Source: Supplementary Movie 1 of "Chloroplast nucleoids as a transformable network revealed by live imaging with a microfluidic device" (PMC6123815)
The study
The authors film chloroplast nucleoids (complexes of chloroplast DNA with RNA and proteins) in the unicellular green alga Chlamydomonas reinhardtii. Each cell has one chloroplast. Cells of 5–10 µm are held in narrow gaps (3.5–4.5 µm) of a microfluidic chamber, fed fresh TAP medium, and imaged as confocal Z-stacks at intervals.

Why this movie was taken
It is the general demonstration of the imaging system, following a group of cells through chloroplast division. One merged panel. Yellow is HU:YFP, a chloroplast nucleoid protein fused to YFP; red is chlorophyll autofluorescence, marking the chloroplast (colours are stated for the companion movies and match here). The strain is not named for this movie; it is presumably the wild-type background (CC-124 mt-) expressing HU:YFP, not the mutant used in other movies. Playback is about 2,000 times real speed; frame interval, total duration and scale bar are not given, and no clock is visible in the frames supplied.

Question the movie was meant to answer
How do chloroplast nucleoids behave over time in living cells as chloroplasts divide?

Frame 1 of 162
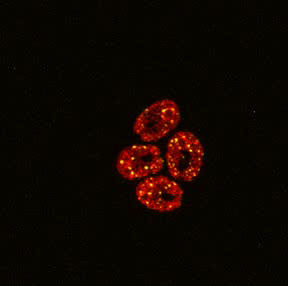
Each of these four Chlamydomonas cells is nearly filled by its single cup-shaped chloroplast, outlined by chlorophyll autofluorescence. The chlorophyll-poor hollow in each is probably the mouth of the cup, where the nucleus and cytosol sit. The chloroplast genome, known from other work to be present in roughly 80 copies, is packed with RNA and proteins into nucleoids. HU, a bacterial-type DNA-binding protein, carries YFP here, so each spot reports packaged DNA rather than DNA amount directly. Chlamydomonas typically grows several-fold, then divides in rapid succession inside the mother wall, and every daughter must inherit chloroplast DNA. The movie asks how nucleoids behave as the organelle is cut: whether they stay as separate particles, or change form and spread before being shared out.

At present the cells look like interphase cells: none has a clear cleavage furrow, and each chloroplast is one continuous body. The nucleoids are discrete spots scattered through the stroma, varying in size and brightness. The left cell has a few large ones, while the right cell has more numerous, smaller ones. In the uppermost cell, several spots ring a rounded body, probably the pyrenoid, the Rubisco-rich compartment around which nucleoids often gather. The tight cluster suggests sisters from an earlier division, though the frame cannot prove it.

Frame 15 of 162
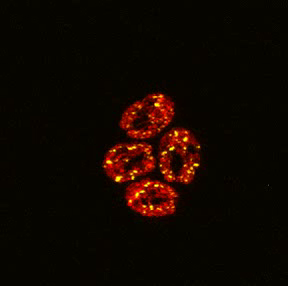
The four cells are growing, with no sign of division yet. Each chloroplast has become roughly a tenth longer and wider, a gain of about a quarter to two-fifths in projected area, while remaining one continuous body. Because the chamber limits cell height, growth appears mainly as lateral spreading. The acetate in TAP, together with photosynthesis, probably fuels it.

The packaged DNA becomes more conspicuous as the organelle enlarges. More HU:YFP spots can be told apart than at the start, and the largest bodies at the outer end of the left cell grow over several frames, so HU:YFP and DNA may be accumulating as the genome replicates. Many spots now look like short bars, but they lengthen in the same direction in every cell, so movement during scanning explains this better than clustering or fusion. Greater brightness alone does not show DNA synthesis, since the chlorophyll signal also dipped and recovered. Many separate spots persist in every cell, so the nucleoids have not dispersed through the stroma.

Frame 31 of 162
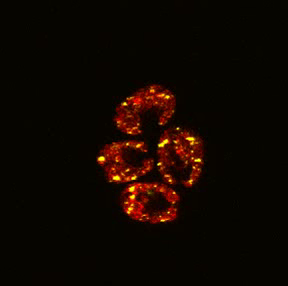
The chloroplasts keep enlarging and now show themselves clearly as cups. Late in the interval, the upper and left chloroplasts change from nearly closed rings to a C shape, and the right one shows a gap at its lower end. The gaps join the chlorophyll-free hollow and no chloroplast is cut in two, so these are probably cup mouths turning into view rather than division furrows. Known pre-division reorientation of the cell could do this (PMC3273483), but so could ordinary turning or a focus shift.

The nucleoids remain many and separate, while a few large ones stand out. In the left cell, two large bodies sit at the outer end, opposite the mouth and so at the cup's base. Large nucleoids also favour the thick side of the lower cell and the end of the right cell away from its gap. The general coarsening of the spots is weaker evidence: they become bars lengthened in one shared direction in all four cells, as movement during scanning would produce, so clustering or fusion is not shown. Small spots persist, so packaged DNA has not dispersed.

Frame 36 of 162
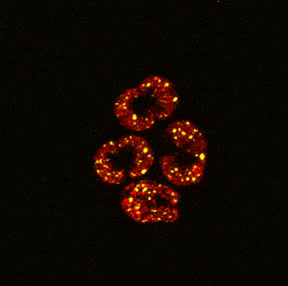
The cells appear to be reorienting and beginning to divide their chloroplasts. The left chloroplast turns first, its cup mouth swinging about a quarter turn with its large nucleoids carried along; the right one turns the opposite way later. This strengthens the case for pre-division rotation: in Chlamydomonas, the protoplast is known to turn 90 degrees inside its wall after losing its flagella and before the first furrow (PMC3273483). By the end, the upper and left chloroplasts have indentations on opposite sides, making two lobes around a shared hollow. A cup mouth would explain only one gap, so cleavage furrows are likely. The right chloroplast is also bilobed, but its large gap may still be the mouth, and the lower cell has only a side notch.

The packaged DNA is finely divided as the furrows start: each cell shows roughly 35–55 separable HU:YFP spots, mostly small, spread through both lobes of the dividing chloroplasts, with only a few large bodies. The spots become smaller, rounder and more numerous in all four cells within one step, including the lower cell that is not yet dividing. Sharper imaging therefore explains that step better than sudden dispersal, and the movie does not show when the nucleoids became so fine.

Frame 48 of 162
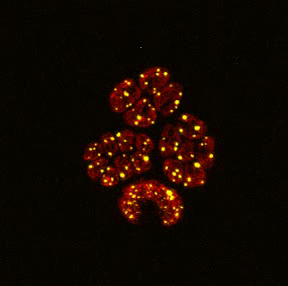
Three mothers carry out multiple fission, their chloroplasts cleaving in quick succession and confirming the furrows suspected earlier. The upper chloroplast goes from two lobes to four daughters, then stops; the left one passes from two halves to about eight small chloroplasts; the right one reaches at least six visible units. Differing cleavage numbers fit the known scaling of division rounds with mother size (PMC10977881), though these mothers did not differ greatly in projected size. The daughters remain packed together, probably still inside the mother walls.

The packaged DNA gathers from fine spots into globules as the cuts finish. Fine HU:YFP spots still fill the lobes around the first furrows; by the end each distinguishable daughter holds several round, bright nucleoids. Separable spots fall from about 50 to about 34 in both the upper and right groups, suggesting fusion or compaction, though HU:YFP redistribution could contribute. Partitioning is uneven: the left mother's largest nucleoid goes whole to one daughter.

The lower chloroplast, still undivided, keeps about 50 fine spots under the same imaging, so this coarsening accompanies division. Its cup turns late by about a quarter turn, carrying its largest nucleoid along, as the left cell's did before cleaving.

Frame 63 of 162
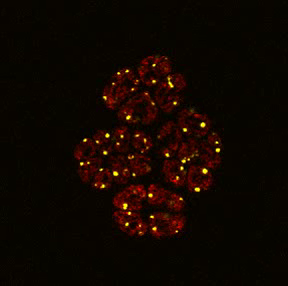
The lower chloroplast now divides, and its nucleoids change form as it does. Cleavage starts with opposite furrows that halve the cup around its hollow; a second pair at right angles soon gives four daughters. Fine HU:YFP specks still fill the stroma as the first furrows appear and persist in places as the second deepen. Soon afterward each quarter holds only a few round, bright nucleoids, and separable spots in the whole group fall from about 50 to about 30. So the packaged DNA is finely divided while the chloroplast is cut, then probably gathers into globules. Fine subdivision would help every daughter inherit genomes. A network joining the specks, known from other work on this alga (PMC13108849), is not resolved here. The large nucleoid carried by the cup persists through the cuts and stays in one quarter.

The daughters in the other three mothers gain about a third in projected area without clear further cleavage. Near the end, spots in one upper and one right daughter line up into short strings. Elsewhere HU:YFP spots thin out, and the left mother's largest nucleoid abruptly becomes a faint blur. Chlorophyll dims throughout at the same time, so a focus shift could explain much of this; movement or renewed dispersal are possible too.

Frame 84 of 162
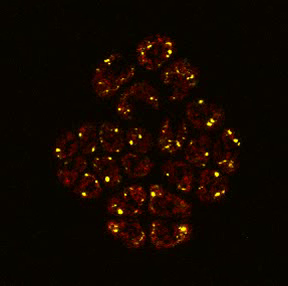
The daughters are now growing and moving apart, and some are redistributing their packaged DNA into smaller bodies. No further cleavage is clear: the upper and lower mothers still have four daughters each and the left about eight. Widening gaps suggest that cell separation is finishing and the mother walls are stretching or loosening, but walls are unlabelled and no daughter has swum away.

In the upper brood, the few round nucleoids persist at first, then late in the interval give way to many fine specks and short strings along the chloroplast. The inner daughter of the right brood does the same as its cup comes into view. Chlorophyll dims meanwhile, but dimming alone would not create new specks; turning or a focus change could reveal some. The globules are therefore probably a reversible state. Whether they are reopening after the last division, perhaps for replication or transcription, or preparing for another cannot be told yet. The inner upper daughter favours the second: its cup opens to a C and its mouth swings about a quarter turn, much as the mothers' cups did before cleaving.

The switch is not synchronous: the left brood keeps mostly compact nucleoids, with few in some daughters, while the lower brood mixes large bodies with specks.

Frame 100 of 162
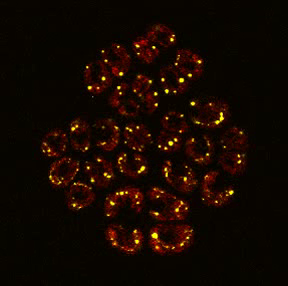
The upper brood divides again, so fission there had paused at four rather than ended. Cups open to a C or U first, then each daughter chloroplast is cut into at least two: the outer left one early, the topmost only near the end, and the inner one into three or four visible units. In the right brood, the inner daughter also splits, and an outer one becomes two units. Because these cells enlarged first, this may be a new growth-and-division round rather than a late cut of the old one.

Nucleoid form follows the same sequence as before. The fine HU:YFP specks and strings that preceded these cuts give way to a few round nucleoids in each product, so dispersal before division probably helps to share genomes out.

Two uncut chloroplasts go further and draw their packaged DNA into nearly continuous strands: late in the interval, HU:YFP runs as a curved band along the rim of the uppermost right-brood chloroplast and along the outer rim of one lower-brood chloroplast. Nucleoids can therefore join, or come very close, along much of a cup before it is cut.

The lower four daughters and the left eight grow without clear cleavage. Many gain numerous smaller nucleoids, often beaded along the cup, perhaps preparing similarly, though late chlorophyll brightening suggests that better focus contributes.

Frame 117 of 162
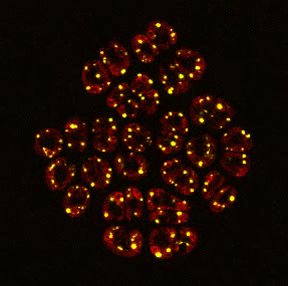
The lower brood now enters the second wave of division, and its packaged DNA passes through a thread-like state. Three of its four chloroplasts are halved; the fourth closes from a C to a ring without a clear cut. In the right brood, the C-shaped chloroplast splits, the cup beside it becomes a two-lobed body that is probably also dividing, and the uppermost becomes bilobed. One left-brood chloroplast also pinches into two lobes, while the upper brood shows no clear new cut. Growth nearly stops early in the interval, so these cuts now divide cells that are no longer enlarging.

HU:YFP briefly forms a nearly continuous strand along the uncut lower cup, then breaks into separate bodies. Its neighbour, which carried a similar strand just before it was cut, now has one half with round globules while the other retains branching threads. This makes a connecting network of packaged DNA more likely, and suggests that compaction is controlled locally, even between sister halves. Threads probably spread genomes through the stroma before they condense, although DNA itself is unlabelled. Dispersal is incomplete: the C-shaped chloroplast's large terminal nucleoid persists and passes to one daughter, so sharing remains uneven.

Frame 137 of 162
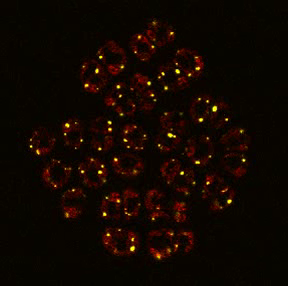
The second division wave is finishing, and the thread-like packaged DNA condenses into separate bodies as it does. In the lower brood, the branching HU:YFP threads in one half of a divided chloroplast soon become round spots, like those its sister half already had. The bilobed chloroplast at the top of the right brood does the same: specks and short strings in its interior give way to a few bright nucleoids while a cleft separates the lobes. A short bar at the base of the uncut lower cup also rounds up into a lasting globule, while beads on its rim cluster and separate. This supports a brief dispersed phase around cleavage, followed by compaction, probably through altered DNA-protein packing.

Several daughters now show a small chlorophyll-poor core inside the brightest part of the chloroplast, probably the pyrenoid at the cup's base. In the already-halved lower-brood chloroplast both halves show one at the same end, and thin chlorophyll strands cross to the opposite arms. Its four lobes are thus probably two cups around hollows; a second cut is unproven.

The colony barely grows. A nucleoid-bearing cell crosses the field for one frame, so unattached cells swim here. Chlorophyll and HU:YFP fade over the last few frames in every brood, most sharply at the end, so the fine spots lost then probably reflect focus or illumination.

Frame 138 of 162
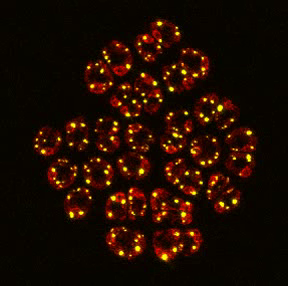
The chloroplasts and their nucleoids do not change state in this single step. Chlorophyll and HU:YFP recover together in every brood while the whole group shifts slightly, so refocusing or restored illumination fits better than synthesis or condensation. Both signals end a little stronger than before the fade, another sign that imaging rather than biology changed. The packaged DNA missing from the last frame was therefore mostly still there. The uncut lower cup again shows its fine beads beside larger bodies, and the lowest left-brood chloroplast, which had looked broken, is again one continuous body.

With the signal restored, nearly every daughter holds several discrete, rounded nucleoids of unequal size. This fits a largely compacted state after the second division wave, with beaded forms persisting in a few chloroplasts.

In the lower-brood chloroplast with four lobes, the thin chlorophyll strands between the left and right lobes are clear again. Those lobes probably remain joined as the arms and base of each half's cup, although closely apposed daughter edges could look similar.

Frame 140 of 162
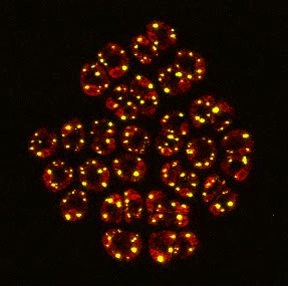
The chloroplasts and their nucleoids stay essentially as they were: no new furrow appears, no cut completes, and the large rounded nucleoids keep their number and their places within each daughter while the whole colony drifts slightly. The compacted state after the second division wave is therefore stable over this short interval, and the signal recovery seen before has held, which again argues that the earlier dimming was not nucleoid loss.

Only the finest HU:YFP specks shift. Along the rim of the uncut lower cup, small beads line up and then separate again, and a pair in one inner right-brood daughter briefly looks like a short rod. These changes reverse within a step, so they are as likely to be jiggling or overlap in depth as real joining. The large bodies may be held more firmly, perhaps by thylakoid or envelope membranes, which are unlabelled here.

Thin chlorophyll strands still span the cleft of the lower-brood chloroplast with four lobes, so its second cut remains unproven.

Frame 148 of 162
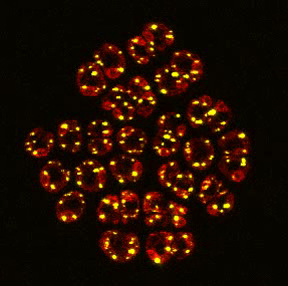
The daughter chloroplasts remain in a pause after the second division wave: no new furrow is clear, they barely grow, and their large nucleoids stay compact and in place. Many nucleoids now look like short bars, but they lengthen in the same direction in nearly every brood while the colony drifts, so movement during scanning explains this better than fusion or a return to threads.

The fine HU:YFP beads in the uncut lower cup regroup beside its persistent large bodies. The cup's upper rim thins and dips slightly, which could be its mouth turning into view or an early furrow.

In the four-lobed lower chloroplast, the chlorophyll between the left and right lobes stays weak but does not fade further: the strands keep about three-fifths of the brightness of the thick lobe. The second cut therefore makes no visible progress, which fits two cups whose hollows lie between the lobes.

The lowest right-brood chloroplast pair now also shows a chlorophyll-poor core within its bright thick part, probably the pyrenoid, as other daughters did earlier, with no large nucleoid clearly attached in this view.

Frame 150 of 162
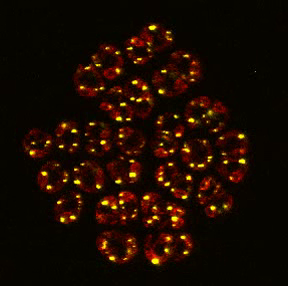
The chloroplasts make no visible step in division here, and their packaged DNA probably keeps its compacted form. In the last step HU:YFP spots disappear in every brood as chlorophyll dims, far too abruptly and synchronously for nucleoids to unpack or lose DNA independently in so many daughters. A shift in imaged depth fits better.

The loss is selective, which hints at how nucleoids sit in the cup. Many bright bodies along the chloroplast rims persist, whereas several seen over the chlorophyll-poor hollows vanish or blur, including the large ones in the upper brood's right-hand pair and between the two uppermost right-brood chloroplasts. These probably lie in chloroplast above or below the hollow, rather than in the cytosol. The left mother's largest nucleoid blurred similarly after the first division, so I now favour focus over dispersal there too.

The weaker signal leaves the lower cup's possible furrow and the four-lobed chloroplast's second cut unresolved.

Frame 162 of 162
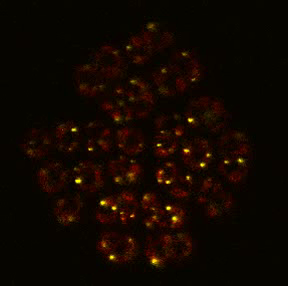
The daughters end the movie in the pause after the second division wave, with their packaged DNA still in compact nucleoids. The HU:YFP spots fade in all broods, return in nearly the same places alongside the chlorophyll signal, and fade again in the last frame. Unpacking and repacking would hardly restore the same pattern in so many cells, so lost focus is the likely cause.

When the signal returns, the large bodies over the hollows in the upper and right broods reappear, supporting my reading that they lay out of focus. The innermost chloroplast in the left brood's upper row, which looked nearly empty, shows about ten spots, so my earlier impression that some daughters received few nucleoids may partly reflect imaging depth. The left-brood chloroplast that had pinched now reads as two rings, each with several nucleoids.

The uncut lower cup gains no clear furrow, and the four-lobed chloroplast's second cut stays unproven. Overall, nucleoids mostly spread into specks or threads around division, then re-form as globules inherited by every distinguishable daughter.

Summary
Each Chlamydomonas cell carries one cup-shaped chloroplast, whose genome copies are packed with proteins, including HU, into nucleoids. Four mother cells enlarged while HU:YFP marked many scattered nucleoids (frames 1–31). Several cups turned, then furrows cut the chloroplasts repeatedly. The upper mother made four daughters, the left about eight and the right at least six by frame 48; the lower made four by frame 63. Around cleavage, nucleoids often appeared as specks, beads or short threads, then as fewer round globules in the products.

Daughters grew and separated (63–84). A second division wave followed in the upper and right broods (84–100), then in the lower brood and more of the right brood (100–137), with one left-brood chloroplast pinching too. Growth nearly stopped around frame 107. Threads again gave way to globules, and pyrenoid-like cores became visible in several daughters from about frame 122. Compact nucleoids then persisted without clear new cuts (138–162), while synchronous dimming, including in the last frame, probably reflected lost focus. No clock is shown and about one frame in nine repeats its neighbour, so only frame numbers can be given.

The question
Chloroplast nucleoids are dynamic: they tend to be finely divided or thread-like around chloroplast cleavage, then re-form as compact globules, and every distinguishable daughter inherits some. The movie answers this partly. Frame 48 gives the best side-by-side evidence, with about 50 fine spots in the undivided lower cup and few round globules per daughter in its divided neighbours; that cup follows the same course by frame 63. Frames 84–137 repeat the sequence: strands run along two uncut cups at 96–100 and a third at 103–104, then give way to globules. The companion movie of a single HU:YFP cell shows the same order more clearly, with large globules breaking into a fine network before the cup is cut into four, and a review reports the same for this alga (PMC13108849). Dispersal is incomplete here, since large nucleoids persist through some cuts. Coarsening before frame 32 is not evidence of clustering, because scanning smeared the spots. Focus changes, sampling and unlabelled DNA leave fusion, network continuity and DNA replication unresolved.

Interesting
1. Sister halves can differ in nucleoid form: around frames 103–117, one lower-brood half held globules while the other kept threads, although both came from a chloroplast with one long strand. Compaction may be triggered locally once a compartment is cut off. I am moderately unsure, because depth differs between halves. Faster volumetric imaging with envelope and DNA labels, with cleavage blocked in some cells, would test this.

2. Large nucleoids can pass whole to one daughter, as in the left mother by frame 48 and the right-brood C-shaped chloroplast by frame 117. Genome inheritance may therefore be uneven and corrected later. Uneven HU:YFP is fairly clear; uneven DNA is a guess. Counting genomes in separated sisters by digital PCR would test it.

3. Division timing varies by brood: the left mother's roughly eight daughters mostly stay undivided while all of the upper four and most of the lower and right daughters divide again. At frame 48 the left and upper groups covered similar areas, so each left daughter was about half the size of an upper one. Small birth size may delay commitment, as known size control predicts (PMC10977881). I am moderately confident about the timing, less about its cause. Tracking volume from birth in many lineages, including size-control mutants, would test it.

